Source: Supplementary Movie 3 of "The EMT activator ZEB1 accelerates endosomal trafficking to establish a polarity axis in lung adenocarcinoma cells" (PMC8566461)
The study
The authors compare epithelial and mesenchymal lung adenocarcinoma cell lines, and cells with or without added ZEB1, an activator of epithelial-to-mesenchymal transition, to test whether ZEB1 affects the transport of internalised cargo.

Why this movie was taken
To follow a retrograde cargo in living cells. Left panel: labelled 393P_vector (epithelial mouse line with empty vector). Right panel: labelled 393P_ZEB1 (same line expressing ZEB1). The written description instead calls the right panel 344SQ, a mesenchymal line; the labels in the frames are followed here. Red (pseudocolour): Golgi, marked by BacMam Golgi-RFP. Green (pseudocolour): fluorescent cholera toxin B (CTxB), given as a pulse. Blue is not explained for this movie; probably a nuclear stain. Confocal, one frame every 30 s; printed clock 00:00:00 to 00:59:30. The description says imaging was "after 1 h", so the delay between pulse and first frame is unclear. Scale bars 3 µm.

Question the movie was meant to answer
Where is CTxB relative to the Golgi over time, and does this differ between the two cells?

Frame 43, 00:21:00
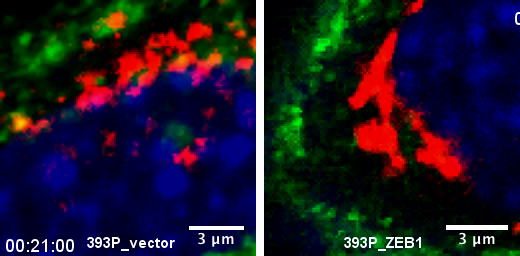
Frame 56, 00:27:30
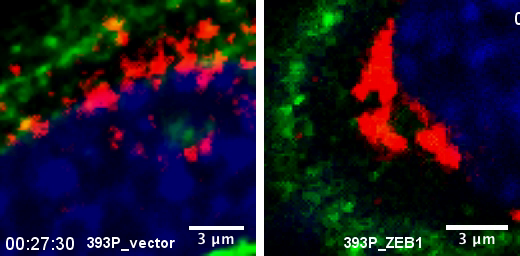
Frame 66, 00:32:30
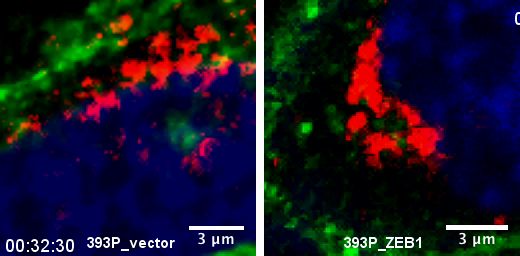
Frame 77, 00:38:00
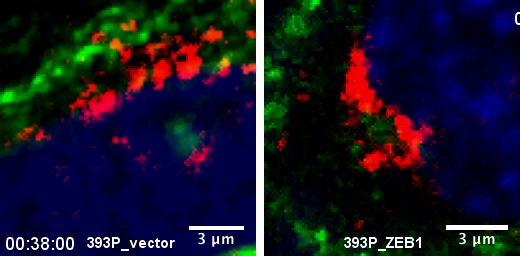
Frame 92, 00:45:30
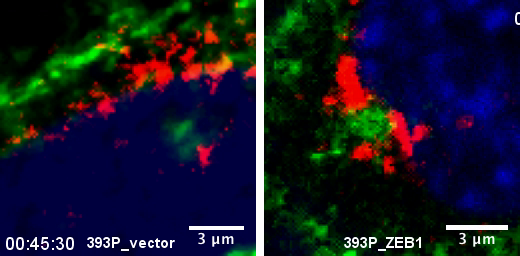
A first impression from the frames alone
The Golgi opens a pocket about 20 minutes before CTxB fills it. Seen: the link between the two lobes is lost near 18 min. Faint CTxB occupies the opening from then on, but strong accumulation starts only at 39:30, after the lobes have rearranged around the site. Known: recycling endosomes and the centrosome often sit inside a Golgi ring in other cells. Inference: the cell may build or expose a pericentriolar sorting site first and load cargo into it later, so Golgi geometry could limit retrograde arrival. Alternatively, the gap appears as Golgi-RFP fades, or focus moves into a space that already existed. The order of events (Golgi rearrangement, then cargo) is not covered by the study background.

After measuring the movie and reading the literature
Golgi gap and first cargo appear together
In one filmed cancer cell, a gap in the Golgi widens at about 20 minutes just as the swallowed cholera toxin subunit first becomes visible there, and the strong signal comes 20 minutes later, so the film does not show a pocket that is opened empty and filled afterwards.

What cannot be tested comes first: this is one cell in one optical plane, with no z-stack, no endosome or centrosome marker, no perturbation, and no replicate in the paper's two other movies. Any causal role of Golgi shape is untested.

Cholera toxin B (CTxB) travels from the cell surface through endosomes to the Golgi. The first reader proposed that the Golgi of the ZEB1 cell opens a pocket near 18 min that CTxB fills about 20 min later.

The opening is real in this plane. Between about 15 and 21 min the red bridge between two lobes vanishes: central red falls from 67 to below 1, while red about 1 um away is unchanged. Fading does not explain it: pixels of equal starting brightness kept 2% of their red in the pocket and 94% elsewhere. The nucleus is nearly still and equally bright then. A narrow, dim cleft appeared in 8 of the first 30 frames, though the lobes stayed connected, so this is a widening. It partly re-closes around frames 58-62.

The proposed order does not hold. CTxB rises in two steps, at 20.5 and 39.5 min. Across 27 placements of the measuring disc in this cell, first CTxB is at frames 40-42 every time; the opening could be scored in 24, and 21 of these lie within 1.5 min of first CTxB, while three show opening 2-4 min earlier. The 20 min interval separates opening from strong signal, not from entry. Early green is clipped to black, so entry may be earlier still.

The best explanation, partly inferred, is gradual loading of an endosome/TGN cluster in the Golgi hollow. Methods describe loading on ice and immediate imaging, although the caption says 'after 1 h'. In COS-1 cells, recycling endosomes lie inside a Golgi ring and hold CTxB at 15-35 min, the nearest known result. Golgi rings around recycling endosomes also form in sea-urchin embryos and cytomegalovirus infection. The source's Fig. 6a shows a CTxB mass surrounded by Golgi lobes at 1 h, uncommented; Supp. Fig. 4 shows no evident such ring in human lines. No figure I viewed gives a time course.

The main rival is a focus change or rotation: the nucleus brightens after 30 min, the field drifts at about frames 57-72, and perinuclear CTxB rises generally late. The vector cell gives no comparable late jump.

What is left as new is one live example of a Golgi gap widening as CTxB first appears. Interest is low.

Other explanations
1) Focus or cell rotation brings an existing ring centre into plane (about 22%). For: single plane; nuclear blue rises after 30 min; field drifts at about frames 57-72; perinuclear CTxB rises generally after frame 86; simultaneous appearance of gap and cargo is what a focus change would also give. Against: at the opening, nuclear position and blue are nearly flat (57-61) and neighbouring red persists. The deciding test (z-stack) cannot be run.
2) Golgi-RFP fading, saturation or chroma compression alone (about 5%). For: red area falls in both panels (R 6578 to 2923, L 11928 to 3283 px from frames 25 and 1); red is saturated. Against: pocket keeps 2% of its red, equal-grey pixels elsewhere 94%.
3) Golgi opens first and thereby gates CTxB loading (about 5%). For: 20 min from opening to strong signal; 3 of 24 placements have opening 2-4 min ahead. Against: cargo is already present at opening in most placements; no perturbation, 1 cell.
4) Arriving endosomes push the lobes apart (about 3%): fits simultaneous onset; untested.

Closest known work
Nearest: PMC3704519 (opened): COS-1 Golgi ring with recycling endosomes confined inside; CTxB followed there at 15, 25 and 35 min of chase. Same cargo, geometry and timescale; differs in being fixed cells without a live opening. What is left as new: one live case in a lung cancer cell of a Golgi gap widening as CTxB first appears. 
PMC11930777 (opened): Golgi ring forms around recycling endosomes in sea-urchin development; no retrograde cargo. 
PMC8469281 (opened) and PMC11853475 (opened): cytomegalovirus-induced Golgi ring around pericentriolar endosomes; ring appearance coincides with Rab10 accumulation; infection, hours. 
PMC11054894 (opened): CTxB in medial/trans Golgi, late times. 
PMC10065074 (opened): EMT trafficking in lung cancer; searched words gave no CTxB or ring passage.

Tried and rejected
Hole topology at three thresholds: too noisy to time the opening. My earlier statement that the lobes were separate bodies before the opening: withdrawn, they stay connected at 30 grey or more. Fading as sole cause: rejected by equal-grey comparison. In-plane drift: rejected for frames 36-56 and near 80, not for about 57-72. Vector patch as a repeat: different timing and no late jump. Eight literature searches: no title or abstract timing a ring opening against cargo. Not possible here: z-focus test, Rab11/TGN/centrosome identity, replicate cells, perturbation.

